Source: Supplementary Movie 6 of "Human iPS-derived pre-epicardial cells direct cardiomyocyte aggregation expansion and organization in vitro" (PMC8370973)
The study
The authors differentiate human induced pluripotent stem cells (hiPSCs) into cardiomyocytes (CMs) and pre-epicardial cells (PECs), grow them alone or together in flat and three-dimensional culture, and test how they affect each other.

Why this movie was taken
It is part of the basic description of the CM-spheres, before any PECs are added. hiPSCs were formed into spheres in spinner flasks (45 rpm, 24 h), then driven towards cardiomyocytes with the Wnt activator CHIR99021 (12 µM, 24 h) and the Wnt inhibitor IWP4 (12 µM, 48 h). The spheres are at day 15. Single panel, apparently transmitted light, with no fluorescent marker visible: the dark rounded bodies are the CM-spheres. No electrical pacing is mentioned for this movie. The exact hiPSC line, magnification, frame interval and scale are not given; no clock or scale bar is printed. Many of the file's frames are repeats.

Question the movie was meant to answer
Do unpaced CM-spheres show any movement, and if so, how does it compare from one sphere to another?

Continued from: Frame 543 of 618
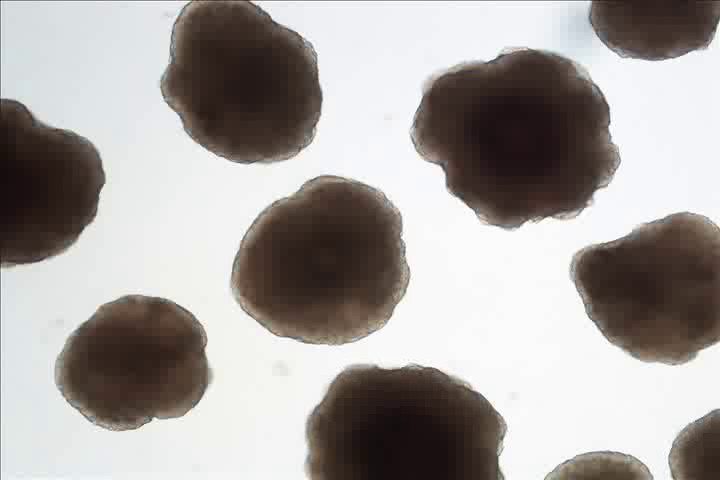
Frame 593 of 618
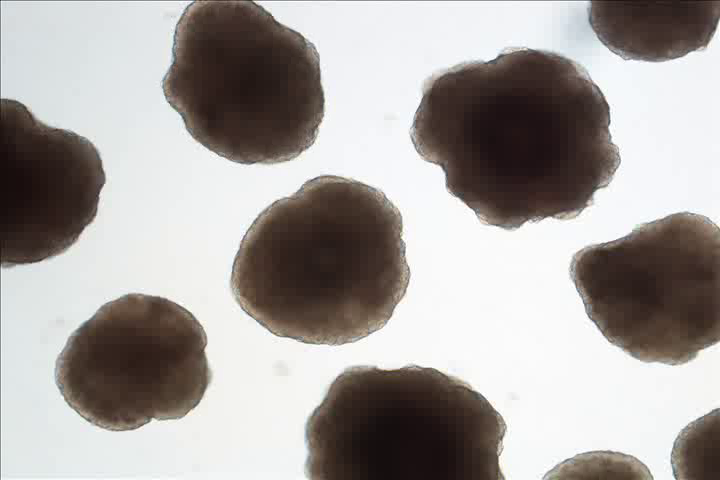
Six microtissues are active in this interval, and their different stages show how independent they are. The large lobed sphere below the central one completes its third beat: its raised upper rim sinks by frame 557 as the tissue shifts sideways, and it is back by 579. The sphere in the lower right corner relaxes by about 565.

Four others then start within about 15 frames. The sphere cut off at the top right moves its near flank at 579, then lowers its rim. The small sphere at the lower edge moves from about 579, soon after the corner sphere relaxed, as in its two earlier beats. The smallest whole sphere starts at 585, about 160 frames after its last onset. The upper sphere shifts both flanks toward its large lobed neighbour at 593, 182 frames after its third twitch and the same spacing as before.

The cluster is probably a chance meeting of unequal rhythms, since each sphere keeps its usual interval and its own direction. The repeated delay between the corner and lower-edge spheres is harder to dismiss, and they might touch out of view. The central, pointed and two darkest spheres stay still, so stage drift is excluded.

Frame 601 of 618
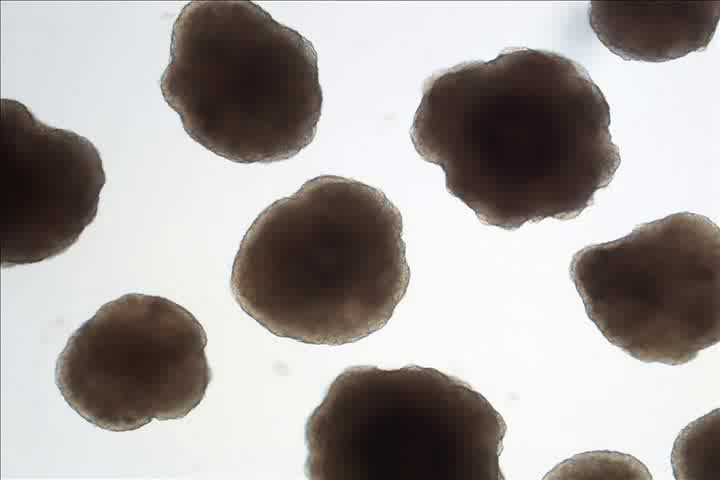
The upper microtissue swings back from its fourth twitch here. By frame 599 both flanks have moved away from its large lobed neighbour and its lower rim has lifted slightly beyond rest, with almost no change in width. This is the opening of the reverse swing seen after each earlier twitch, so the beat is not over yet. Four twitches along one path, at nearly equal spacing, fit a single steady pacemaker that drives the same cardiomyocytes each time.

Three other beats are in their active phase. The sphere cut off at the top right has its rim at its lowest. The smallest whole sphere keeps its upper rim raised and begins to push its lower rim outward, growing longer and narrower as before. The small sphere at the lower edge holds its flank outward.

The central, pointed, large lobed and lower lobed spheres hold still. That only some spheres are contracting, each at its own stage, argues against any shared signal or movement of the medium.

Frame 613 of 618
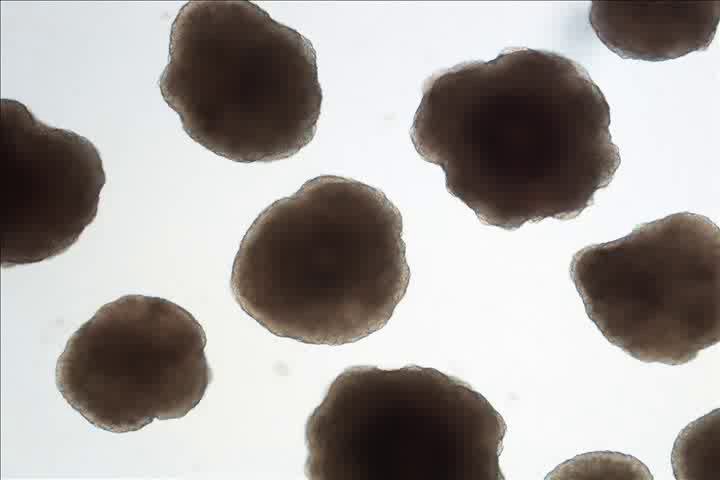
The sphere cut off at the top right relaxes here, lifting its rim about halfway by frame 613. The small sphere at the lower edge also draws its flank back by 607 to 613. In both, tension is probably falling as calcium is cleared.

The smallest whole sphere is not yet relaxed. By 607 its lower rim is pushed fully outward, and by 613 its upper rim has sunk to rest while the lower rim stays out and the flanks stay drawn in. In each earlier beat this was the last active stage before a quick release. The upper sphere meanwhile swings past rest, away from its large lobed neighbour with its lower rim well raised, the slow second half of its beat. Neither return is complete.

The central, pointed, lower lobed and two darkest spheres hold still, so neither stage drift nor a fluid disturbance is likely. The strongest evidence for unpaced beating is that single spheres repeat their own movement three to five times, each along its own path and at its own spacing.

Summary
The CM-spheres are compact, separate microtissues, and most of them beat without pacing. In such tissues cardiomyocytes usually fire through pacemaker currents and calcium cycling, pass excitation through gap junctions and shorten their sarcomeres; here I see only movement, not voltage or calcium. Each beat moves a rim by about one percent of the sphere's width, well above the residual motion of the still spheres, and each sphere repeats its own path. The upper sphere twitches at about frames 45, 227, 411 and 593, first toward its large lobed neighbour, then past rest the other way. The pointed sphere draws its tip in, then pushes it out, from about 37, 207 and 445. The smallest whole sphere lengthens and narrows from about 121, 269, 425 and 585, and was finishing a beat when the movie opened. The lower lobed sphere beats three times, the top-right one five times, and the two at the lower edge and corner also repeat. The central sphere moves only once (165 to about 200). The two darkest spheres, one large and lobed, one cut off at the left edge, show no rim movement. No contraction spreads through the group.

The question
Yes. Unpaced CM-spheres move, and they differ in rhythm, pattern and whether they move at all. Eight of the ten move and seven repeat. The picture renews evenly, about every seventh file frame, so spacings can be compared although real rates cannot be given. The upper sphere is very steady (182, 184 and 182 frames), and the smallest is faster and slows slightly (148, 156 and 160). The lower lobed one is slower (about 224 and 218). The top-right one runs near 126 to 128 with one longer pause of 174, and the pointed one is irregular (170 and 238). Beats of different spheres overlap at times, but their unequal intervals show that there is no common rhythm. Several spheres mainly tilt or shift; the smallest clearly changes shape.

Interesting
First, beats have stages. The upper sphere swings one way and then the other, and the pointed one pulls in before it extends. Contraction may travel across unevenly arranged muscle, or the sphere may roll as it shortens. I am sure of the stages, but less sure of the cause. Fast calcium imaging with rim tracking, then troponin T and α-actinin staining of the same spheres, would test it.

Second, the small lower-edge sphere starts each of its three beats just as the corner sphere relaxes, and both lengthen their interval the second time. They may touch outside the field. In other work, fused cardiac spheroids joined electrically within hours [PMC5929561], and compressed spheroids without contact synchronised through a shared surface [PMC8313529]. Chance remains possible with three beats. A wider field, and moving the two apart, would decide.

Third, two spheres never move and the central one moves once. They may contain fewer cardiomyocytes, lack a working pacemaker, couple poorly, or hide motion in thick tissue. Darkness or size alone does not explain it, since the dark lower lobed sphere beats. Confidence is low. Calcium imaging, pacing, and troponin T and connexin 43 staining would separate these possibilities.

